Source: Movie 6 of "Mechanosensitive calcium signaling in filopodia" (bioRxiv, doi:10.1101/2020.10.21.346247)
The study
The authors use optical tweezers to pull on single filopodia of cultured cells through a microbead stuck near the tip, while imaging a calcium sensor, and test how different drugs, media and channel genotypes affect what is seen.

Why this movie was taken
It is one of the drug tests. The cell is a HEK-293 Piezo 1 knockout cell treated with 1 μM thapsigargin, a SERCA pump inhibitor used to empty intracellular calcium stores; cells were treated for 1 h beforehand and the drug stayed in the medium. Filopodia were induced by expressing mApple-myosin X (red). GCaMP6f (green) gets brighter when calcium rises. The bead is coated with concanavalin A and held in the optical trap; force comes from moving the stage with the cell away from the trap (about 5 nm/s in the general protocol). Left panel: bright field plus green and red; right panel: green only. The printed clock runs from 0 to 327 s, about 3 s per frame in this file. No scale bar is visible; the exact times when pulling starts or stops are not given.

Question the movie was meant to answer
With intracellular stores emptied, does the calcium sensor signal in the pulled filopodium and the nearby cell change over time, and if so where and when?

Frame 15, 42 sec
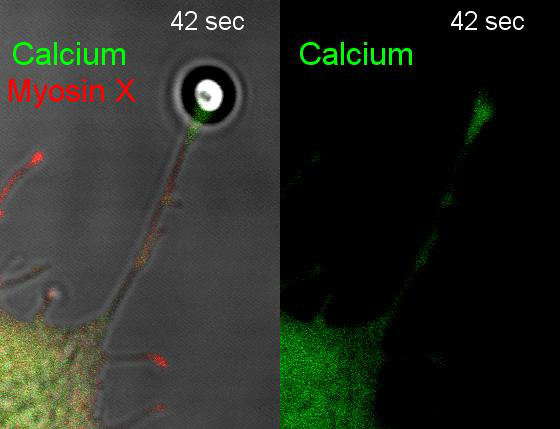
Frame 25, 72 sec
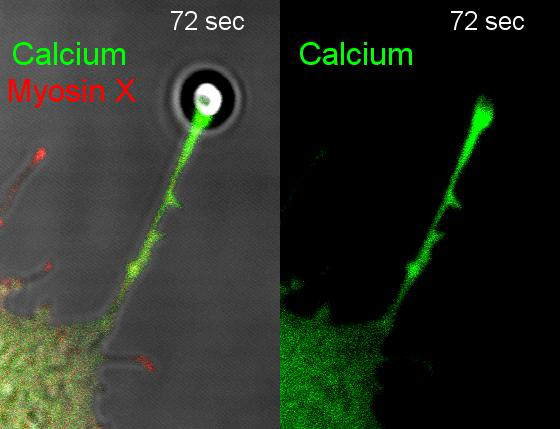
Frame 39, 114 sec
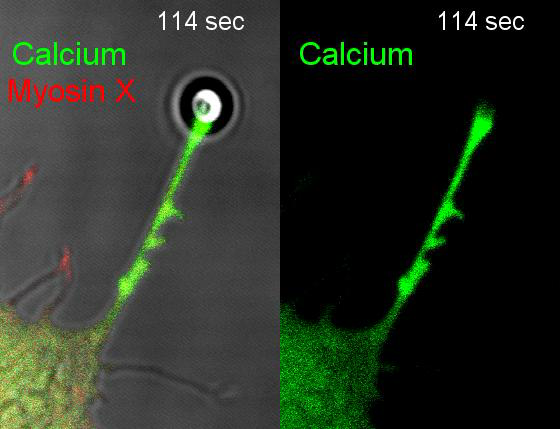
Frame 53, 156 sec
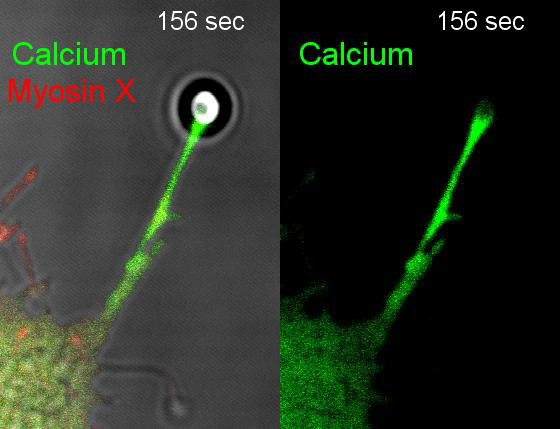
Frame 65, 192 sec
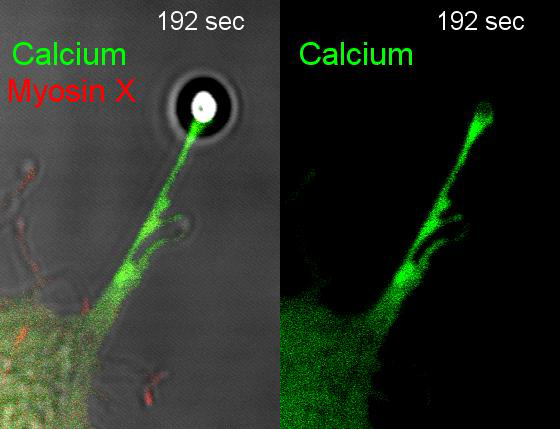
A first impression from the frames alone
The filopodium seems to switch between two calcium states: a bead-end gradient and a filled shaft with a sharp cellward edge. Seen: until about 66 s the rise is mostly at the bead end. At 72 s the shaft fills within one frame. Later it drops to a graded, bead-end-bright profile (93 s, and most strikingly 129 s) and refills by the next frame. In the filled state, brightness stays high down to the cluster and then falls abruptly. In the low state it declines smoothly from the bead. Known: diffusion in a short thin tube takes about seconds, and plasma-membrane extrusion can clear calcium with SERCA blocked. Inference: a persistent bead-end source could be joined intermittently by distributed or cooperative channel opening along the shaft, possibly electrical. This would be more than one source varying in strength. Sensor saturation and the thick cluster could mimic a plateau.

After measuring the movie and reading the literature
Calcium pulses fill a pulled filopodium by degrees
In this one pulled filopodium the calcium signal does drop to a bead-end glow and refill within seconds, but the pulses come in graded sizes rather than two clear states, and the paper already shows them as oscillations and reports spread from the tip.

First, what is missing. Line scans, a volume dye, a voltage indicator and channel block do not exist for this cell, so cause is inferred. One test also went against me: in three other movies of three, far-shaft brightness fits two groups better than one. Those series include silent stretches, so the groups may be quiet and active.

A filopodium held by a bead brightens with calcium after its stores have been emptied. The first reader saw it switch between a bead-end gradient and a filled shaft with a sharp edge. The fast changes are real: cluster signal rises 4.4-fold between frames 24 and 25 and falls and recovers around 32 and 44, while the bright-field image and cell body stay steady. The change is smallest near the bead and 7-8-fold at the cluster.

In this cell two states are not supported. Ten of 29 frames lie between trough and peak, 2 are troughs, and the two-group fit gains nothing for cluster amplitude or ratio, although it finds every simulated two-state series. The edge sits where a wide cluster meets a narrow base, and the base brightens with it. 'Within one frame' means within 3 s; recording was at 2 fps.

In the single onset of Movie 2B the signal starts at the tip and reaches the base in about 1.5 s; in one pulse of Movie 5B the far shaft fades first, leaving the graded look. Movies 4 and 10 show tip-only to full fills, and the EGTA movie almost no shaft signal. I infer tip-weighted entry of variable strength, spread and clearance, with saturation flattening strong profiles. A simulation with assumed parameters gives the pattern at up to about 4-fold, less than seen, and a one-amplitude model leaves 17-27% of variance.

Graded entry along the shaft stays possible. Near and far shaft never moved oppositely in 20 large steps here, but in Movie 4, frames 60-62, the tip half dims while the cell half brightens; the cell body brightens too.

The paper plots these pulses in Fig 3B-C and reports tip-to-cell spread and oscillations near 10 s in 8 of 11 filopodia. Fig 5 plots only maxima. The nearest opened other paper, PMC3907062, maps entry along growth-cone filopodia, mostly at tips. What is new is small: a profile-shape test in one movie. Score: low.

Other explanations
(a) Two discrete regimes, a tip source plus all-or-none shaft opening: about 10%. For: abrupt troughs at 2 of 29 frames; two-group fits in 3 of 3 other movies (silent frames included). Against: 10 of 29 intermediate frames and the amplitude and ratio tests in this movie.
(b) Graded entry along the shaft added to the tip source: about 20%. For: in Movie 4 frames 60 to 62, with a wider band to exclude sideways drift, band 2 falls 645 to 363 while band 5 rises 216 to 513; Movie 10 frame 56 is brighter in the far shaft (506, 679) than the middle (248); in Movie 5B a rise starts at the base at 468.5 s with a steady tip. PMC3907062 reports entry starting along the whole length of growth-cone filopodia, mostly at tips. Against: in Movie 4 the cell body brightens at the same moment and focus is not excluded; 5B accompanies the reported cortex activation; 0 of 20 opposite steps in Movie 6. All hints come from other cells.
(c) Cell-wide event: about 3%. Cell body r = 0.20 (p = 0.21), neighbouring areas r = -0.29 and 0.05 with the cluster. A local electrical event is untested.
(d) Focus, splice or display artefact making the troughs: about 2%; clipping and width do flatten the filled look.

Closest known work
Nearest: the source preprint 10.1101/2020.10.21.346247, opened: the same cell and pulses, tip-to-base spread, oscillations. Left as new: only the measured profile shapes and the negative two-state test in this one movie.
PMC3907062 (Mol Brain 2013), opened in passages: periodic calcium entries in growth-cone filopodia, kymographs show starts along the whole length but mostly at tips; same local tip-dominated oscillation, differs in cell type, no pulling and STIM1/TRPC1 dependence.
PMC5146291 (Nat Commun 2016), opened in passages: L-type channels and GCaMP6s signals at myosin-X filopodia tips; no pulling, no profile switching in those passages.
Openings only, not opened: PMC9414478 (store-operated entry and filopodia) and PMC12480455 (transients in single stereocilia).

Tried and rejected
Two-state tests of amplitude, ratio and first component with simulated controls: negative in Movie 6 except the one-outlier split. The same kind of test in Movies 4, 10 and 5B favoured two groups in 3 of 3; left unresolved because silent frames are included. Lag between bead side and cluster in Movie 6: only zero lag, as 3 s sampling cannot resolve about 1.5 s. Periodicity in Movie 6: none found at this sampling. Opposite-sign steps: 0 of 20 in Movie 6, 0 of 23 in Movie 10, 1 of 20 in 5B, 7 of 46 in Movie 4. The Movie 4 frames 60-62 change persists in a wider band, so sideways drift is rejected; focus is not. Fixed-shape fits limited by movement; their bimodality coefficients discarded. A check failed and was redone in a check.

